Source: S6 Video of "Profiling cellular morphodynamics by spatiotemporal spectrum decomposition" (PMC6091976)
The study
The authors track the edge of migrating Cos7 cells (monkey kidney, fibroblast-like) in time-lapse films, measure local protrusion and retraction, and test how the motion depends on signalling. One tool is a light-controlled construct (YFP-PI-Vav2) that acutely and reversibly inhibits Vav2, an activator of Rho-family GTPases.

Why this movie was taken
It shows one cell before, during and after inhibition. Blue light pulses are given from 6 to 18 min; the cell is not inhibited before 6 min or after 18 min. The pulse length for this cell is not stated. The grey image is probably mCherry-LifeAct, which labels actin. Coloured lines are the computed cell outlines, accumulating over time, from blue (early) to red (late), as on the colour bar. The grey image in the last frame looks like that in the first, so it may not update. Single panel, epifluorescence, one frame per 10 s, clock 00:00 to 30:00 (min). Scale bar 25 µm.

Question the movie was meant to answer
How does the cell edge move, and where around the perimeter, before, during and after Vav2 inhibition?

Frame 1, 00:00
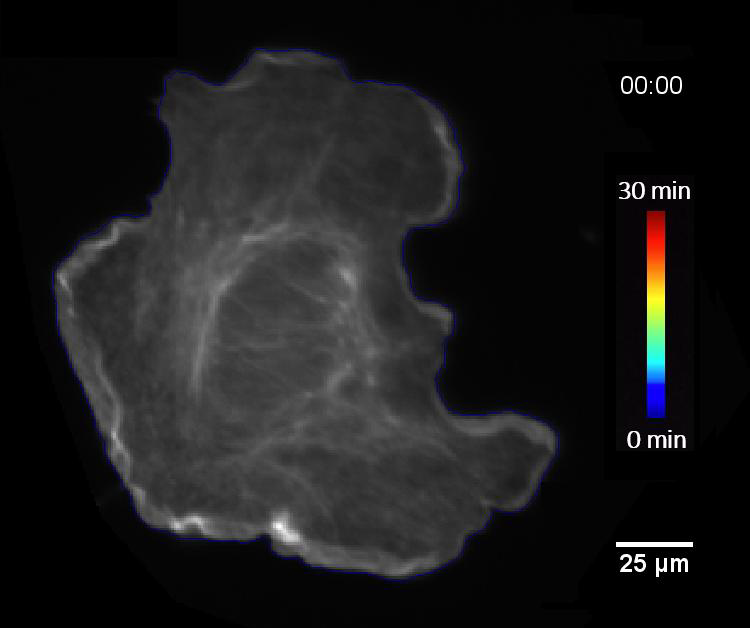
This Cos7 cell is spread thin and, before any inhibition, carries several actin-rich fronts at once rather than one clear leading edge. In cells like this, Rac1 drives branched actin assembly through WAVE and Arp2/3, and the growing filaments push the membrane out. Retrograde flow, myosin contraction and membrane tension pull it back, while adhesions determine how much of the pushing becomes advance. Vav2 loads Rho-family GTPases, Rac1 among them, with GTP. Blue light from 6 to 18 min will inhibit it reversibly, testing how much edge motion depends on its activity and whether every part of the perimeter responds alike.

The signal, probably LifeAct, forms a dense band along the long convex margin and caps the separate lobes, as expected of lamellipodia. The brightest patches there are probably ruffles or folds, since epifluorescence sums actin through the cell's thickness. The concave stretches between lobes mostly lack this band, so they are probably quieter edges held under tension between adhesions. Deeper in, actin bundles encircle a central region that probably holds the nucleus, suggesting a contractile network. With only one outline drawn, the cell's shape shows where protrusive machinery is concentrated, but not yet which edges are advancing or retracting.

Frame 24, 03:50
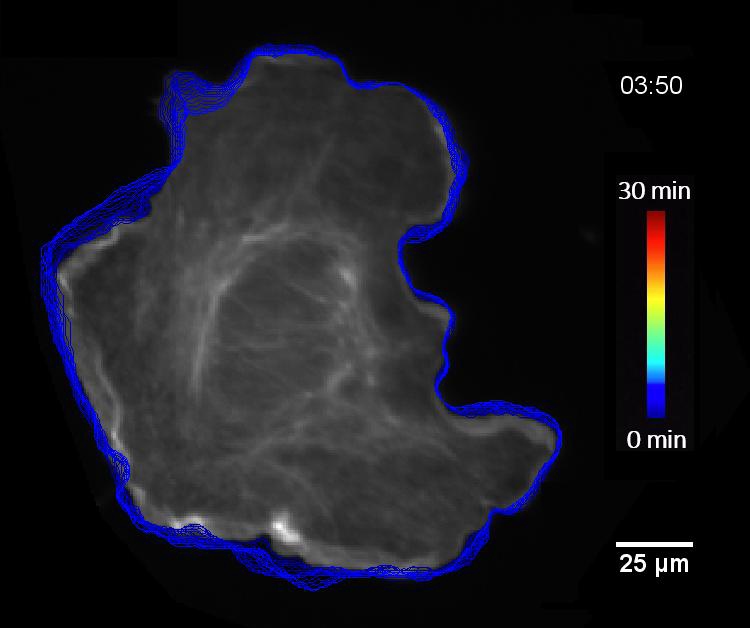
Without any Vav2 inhibition, the cell is already remodelling its perimeter region by region, pushing in some places while withdrawing in others. At the shoulder of the long convex front the tip steps out by about 3-5 µm, and the concave stretch beside it advances further, by roughly 8-10 µm. Branched actin assembly, probably Rac1-driven, may be recruiting neighbouring edge there. A second bulge fills the dent beside the brightest actin patch at the opposite end of this front, advancing about 10 µm within two minutes and then spreading sideways along the margin.

Meanwhile the pointed corner above the shoulder pulls back by about 10 µm, mostly after 02:30. That late acceleration would fit an adhesion giving way under contraction, though local loss of actin assembly is also possible. On the far side, the deep wall of the notch hardly moves, as expected of a quiet, tensed edge, but its roof, the underside of the upper lobe, pushes into the gap by about 5 µm. Concavity alone therefore does not predict quiescence on either side. The actin image is frozen, so only the outlines report motion; they provide the baseline for inhibition.

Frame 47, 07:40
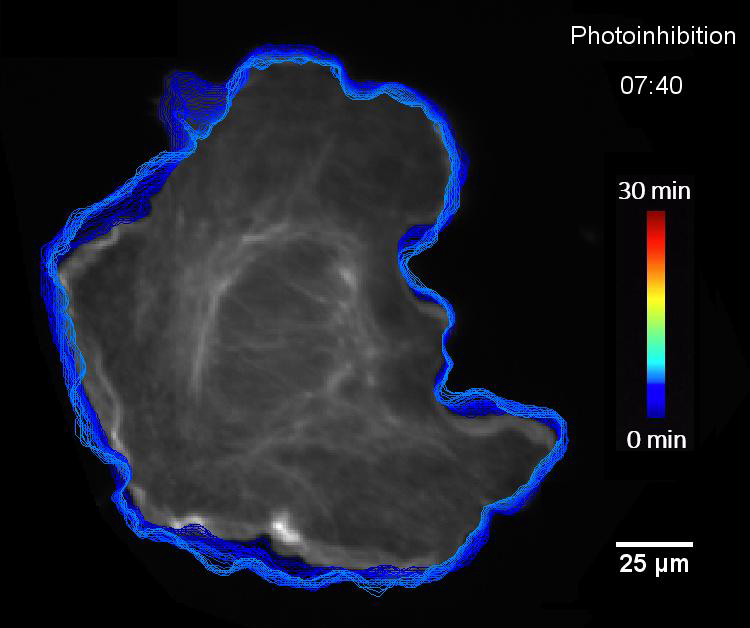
After about 100 seconds of Vav2 inhibition, the cell has not collapsed or stopped moving, but retraction already outweighs protrusion: since 06:00 its edge has given up roughly 660 µm² and gained about 270 µm², whereas it was gaining slightly more than it lost in the two minutes before. The losses are shallow and spread out. The margin just below the shoulder slips back by about 4 µm, and the upper lobe and the far lobe's lower flank by 1-3 µm. The pointed corner lost most of its remaining length before the light came on at 06:00, so that withdrawal cannot be blamed on inhibition.

The concave stretch beside the shoulder, parts of the margin opposite and the deep corner at the base of the far lobe keep advancing, by about 2-4 µm. Other Rac1 activators, or GTPases and Arp2/3 networks already switched on, probably sustain this protrusion. The long front has also become more scalloped, with small bulges beside indentations, which might mean actin assembly is less coordinated along the edge, although baseline drift or a response to blue light could also contribute. The notch's roof continues an advance that began before the light, and its deep wall now starts to follow.

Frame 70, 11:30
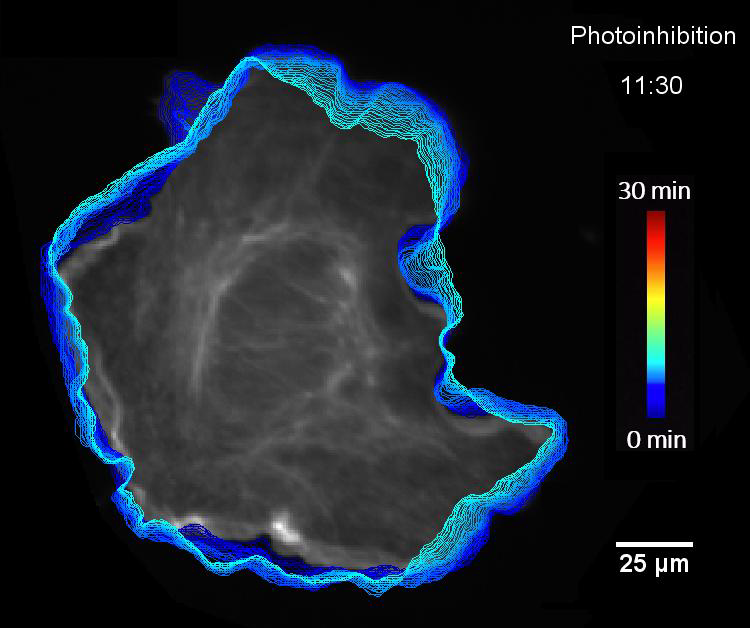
From about three minutes into Vav2 inhibition, the cell concentrates its withdrawal in the protruding lobes rather than around its whole perimeter. The upper lobe's rounded outer margin moves little until about 09:00, then peels back steadily by roughly 7-10 µm, and the lower flank of the far lobe, already slipping slowly, loses about 4-6 µm. Successive outlines step inward gradually rather than snapping, as expected if actin assembly at those edges has fallen below retrograde flow and contraction. The upper lobe's two ends barely move, so adhesions probably pin them while the membrane between straightens.

The notch below that lobe does the opposite, advancing more than 10 µm until it is nearly filled, and the edge between the lobe's apex and the shoulder re-extends by about 3-5 µm. Other Rac1 activators could drive this, or a limited pool of actin and Arp2/3 may be shifting there. The long front mostly stalls or slips slightly. The cell as a whole has been losing area at a fairly steady 200-250 µm²/min since soon after the light came on, so the late start belongs to the lobe rather than to the cell's response. Its active GTPases, networks or adhesions may simply last longer, although spontaneous retraction cannot be excluded in one cell.

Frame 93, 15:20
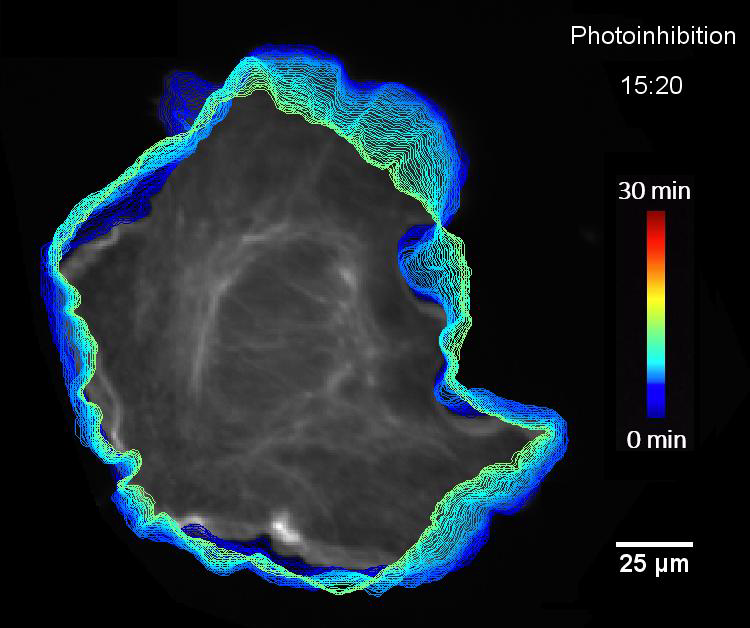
Nine minutes into Vav2 inhibition, the cell is still withdrawing its upper lobe, while neighbouring edge stays extended. The lobe's rounded corner recedes another 10-15 µm at a fairly steady 3-4 µm/min, flattening the lobe into a nearly straight margin. That margin still hinges at the junction with the former notch, but the lobe's apex gives way after about 13:00 and pulls in by several micrometres, so I was wrong to treat both ends as lasting anchors. Loss of Rac-dependent protrusion, with contraction pulling on adhesions that are no longer renewed, could explain this.

The far lobe's lower flank retreats by roughly 5-10 µm while its tip hardly moves, and parts of the long front slip back. The filled notch now bulges past the hinge but slows by about 14:00, and a few micrometres of advance continue beside the upper lobe and along the bottom margin. Residual protrusion implies other GTPase activators or incomplete inhibition; retraction is widespread but not uniform.

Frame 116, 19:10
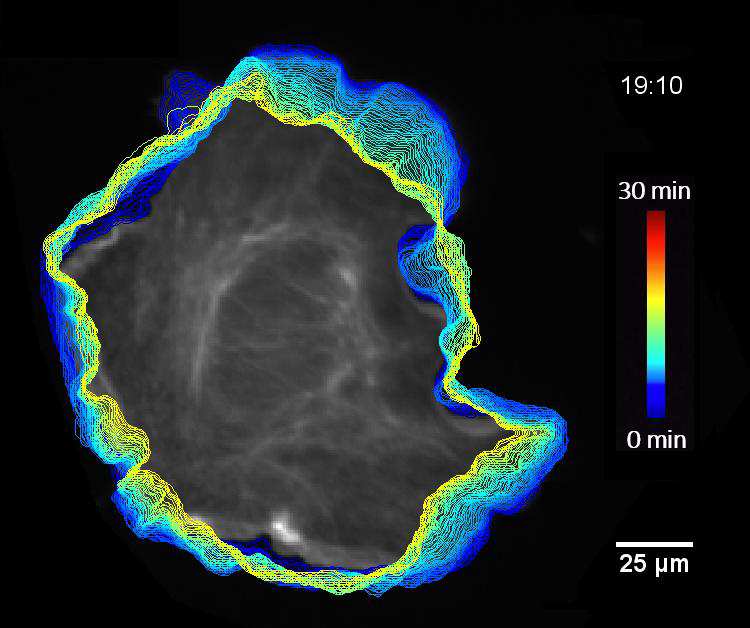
Seventy seconds after Vav2 is released from inhibition, the cell has not resumed protrusion all around, and its withdrawal has moved to other edges. The upper lobe's long retreat largely stalls while the light is still on, perhaps because its straightened margin has met firmer adhesions or resisting membrane tension. Lateral parts of the long front instead draw back 5-10 µm in two scallops beside a narrow point that moves less, probably a stronger adhesion. Their retreat continues after 18:00.

The far lobe's lower flank narrows it, and its tip, stable until now, withdraws by roughly 10 µm, mostly late, perhaps as tip adhesions yield to contraction. The filled notch slips back a few micrometres. The shoulder regains a few micrometres while still inhibited, so that advance cannot be a release effect. Small late advances at the upper lobe's apex and beside it may hint at recovery, but rebuilding GTPase activity, actin networks and adhesions probably takes longer.

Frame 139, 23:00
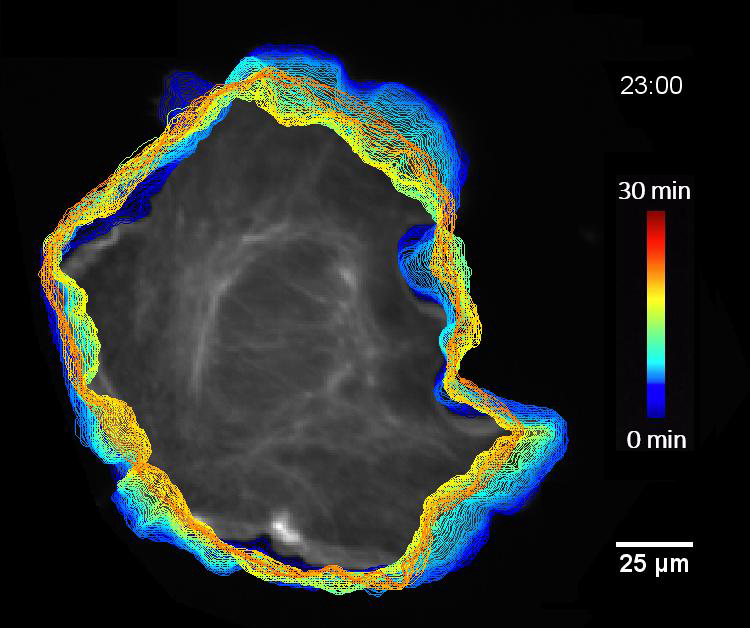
Within five minutes of Vav2's release from inhibition, the cell largely reverses its edge motion, pushing out many margins that it withdrew under the light. Its area bottoms out at about 20:00, some two minutes after release, and then climbs. The flank below the shoulder leads, springing out by roughly 5-10 µm with widely spaced outlines by about 20:30. The upper lobe's straightened margin then advances by about 10-14 µm, mostly after 20:30, which supports the hint of recovery at its apex. The two scallops start later, still creeping inward until about 21:00 and then springing out by roughly 5-8 µm, mostly in the last minute, so local adhesions and actin networks probably set the lag. The far lobe's lower flank regains about 5 µm, while its tip recovers only about 3 µm.

Meanwhile, the filled notch and the bulge below it withdraw by about 5 µm, and the bottom margin slips back slightly. This opposite swing fits restored Rac1-driven assembly competing for actin, or membrane tension opposing other edges. The long front also becomes smoother, as if protrusion is better coordinated again, but spontaneous cycling remains possible in one cell.

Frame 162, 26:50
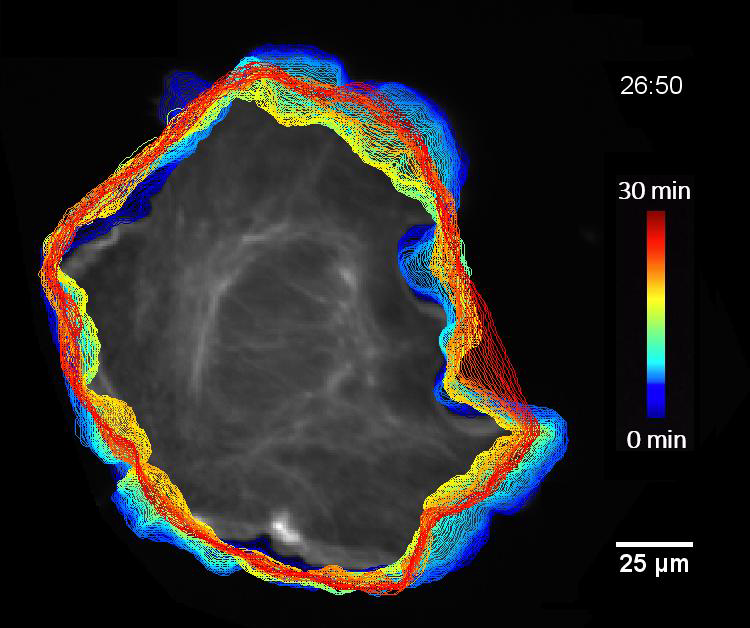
Six to nine minutes after Vav2's release from inhibition, the cell goes beyond recovery and spreads into ground it had never covered. The deep corner between the bulge and the far lobe, nearly still until about 24:00, fills in as a sheet whose edge advances 15-20 µm at roughly 5-6 µm/min, overrunning the bulge by the end. Probably Rac1-driven branched actin pushes it, while tension along the edge, held by adhesions at either side, keeps it almost straight. The frozen actin image cannot show whether this sheet is attached underneath.

The far lobe keeps recovering: its tip and outer flank advance about 4-6 µm, but a point farther along the flank stays put and becomes a sharp kink, probably an adhesion. The upper lobe and the lower scallop regain a few more micrometres, and the filled notch re-extends by about 4 µm. The long front does not join in evenly: the stretch below the shoulder, first to rebound, slips back several micrometres, and the upper scallop stops gaining by about 24:00 and then loses a little. The cell therefore still trades edge between regions, so competition for actin or membrane tension remains possible. Restored Vav2 activity fits the overall gain, although the corner's late start leaves room for spontaneous spreading.

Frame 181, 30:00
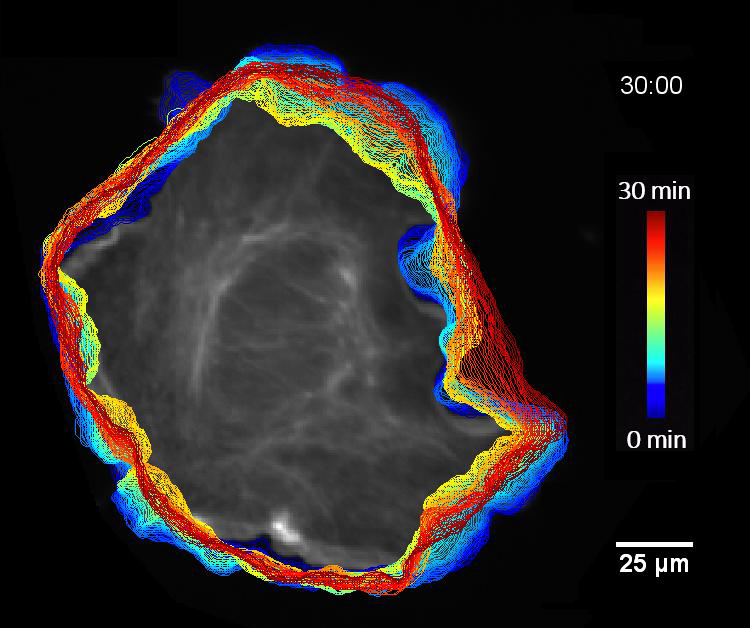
Nine to twelve minutes after Vav2's release from inhibition, the cell is still spreading, and its most inhibition-sensitive regions now lead the advance. The far lobe's tip pushes out about 8-10 µm, mostly from about 27:50 to 29:30, and regains roughly its pre-inhibition reach. Its flank follows by several micrometres, including the kink I took for an adhesion, so any anchor there was temporary. The upper lobe's margin gains a few more micrometres.

The sheet in the former corner keeps advancing but slows to about 2 µm/min, and from about 29:00 its edge bows outward instead of staying straight. Local actin assembly there probably now outpushes edge tension, while the slowing fits rising membrane tension.

The cell recovers protrusion, not its original shape: the upper lobe and much of the long front remain inside their early limits, while the sheet covers new ground. Reversibility supports Vav2 promoting protrusion in selected regions, but one cell cannot exclude slow spontaneous cycling or light effects.

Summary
The Cos7 cell moves its edge by balancing actin assembly, probably Rac1-driven, against retrograde flow, myosin contraction and membrane tension, with adhesions setting where advance holds. Before inhibition (00:00-06:00), regions already behave independently: the shoulder and the notch's roof advance while the pointed corner withdraws, and total area stays near 18,400 µm². Soon after blue light inhibits Vav2, retraction outweighs protrusion, at first as shallow, scattered losses. From about 09:00 the upper lobe peels back, losing roughly 20 µm by 15:20, and the far lobe's lower flank retreats. The notch beneath the upper lobe fills in meanwhile. The long front retracts more strongly late in inhibition, and its scallops and the far lobe's tip are still withdrawing just after release at 18:00. Area is lowest at about 20:00, roughly 17% below its value at light onset.

By 23:00 many withdrawn margins are protruding again, starting at different times. From about 24:00 a sheet fills the deep corner, and the far lobe's tip recovers by 30:00, when nearly all the lost area has been regained. The simplest reading is that Vav2 supports protrusion at selected edges, while other activators sustain the rest. The cell recovers its area but becomes more polygonal than lobed.

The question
The movie answers partly. Before inhibition, protrusion and retraction coexist around the perimeter (00:00-06:00). During inhibition, net loss begins within about a minute and comes to dominate at the upper lobe, the far lobe's flank and parts of the long front, while the notch and some neighbouring margins advance (07:40, 15:20). After release, protrusion returns at most withdrawn margins and extends into the former corner (23:00, 30:00). Where and when the edge moves is therefore clear, and the timing of net loss and gain fits Vav2 supporting protrusion. Cause is less certain: the pointed corner retracted and the notch began to fill before the light, the largest lobe peeled only after three minutes, and recovery was staggered. In the same study, a second inhibited cell (S7 Video) also shrank, by about 8%, though its slow shrinkage started before the light; after 18 min it stopped shrinking and made local bursts without regaining its area. An uninhibited migrating cell (S1 Video) withdrew its rear by tens of micrometres on its own. Without a light-only control, Vav2 inhibition cannot be fully separated from spontaneous cycling, and the frozen actin image cannot reveal mechanism.

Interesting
1. The notch advances while the adjoining lobe retracts, then slips back after release. Its roof was already advancing before the light, so this could be Vav2-independent protrusion carrying on, or tension straightening a concave edge. The motion is clear, the cause uncertain. A Rac1 biosensor with Arp2/3 inhibition by CK-666 would help separate these.

2. The cell spreads beyond its original perimeter at the corner, by 15-20 µm from about 24:00. Rac1 activity may overshoot after release, or the spreading may be spontaneous. The expansion is certain, a rebound only moderately plausible. Repeated light cycles in many cells, with a light-only control lacking the Vav2 inhibitory part, would test whether it is time-locked to release.

3. Retracting lobes become straight margins meeting at corners, some of which later move. Temporary adhesions may hold edges under line tension. The shape change is clear, adhesion involvement a guess. Live paxillin imaging with traction force microscopy, plus laser cutting of the edge, would test it.

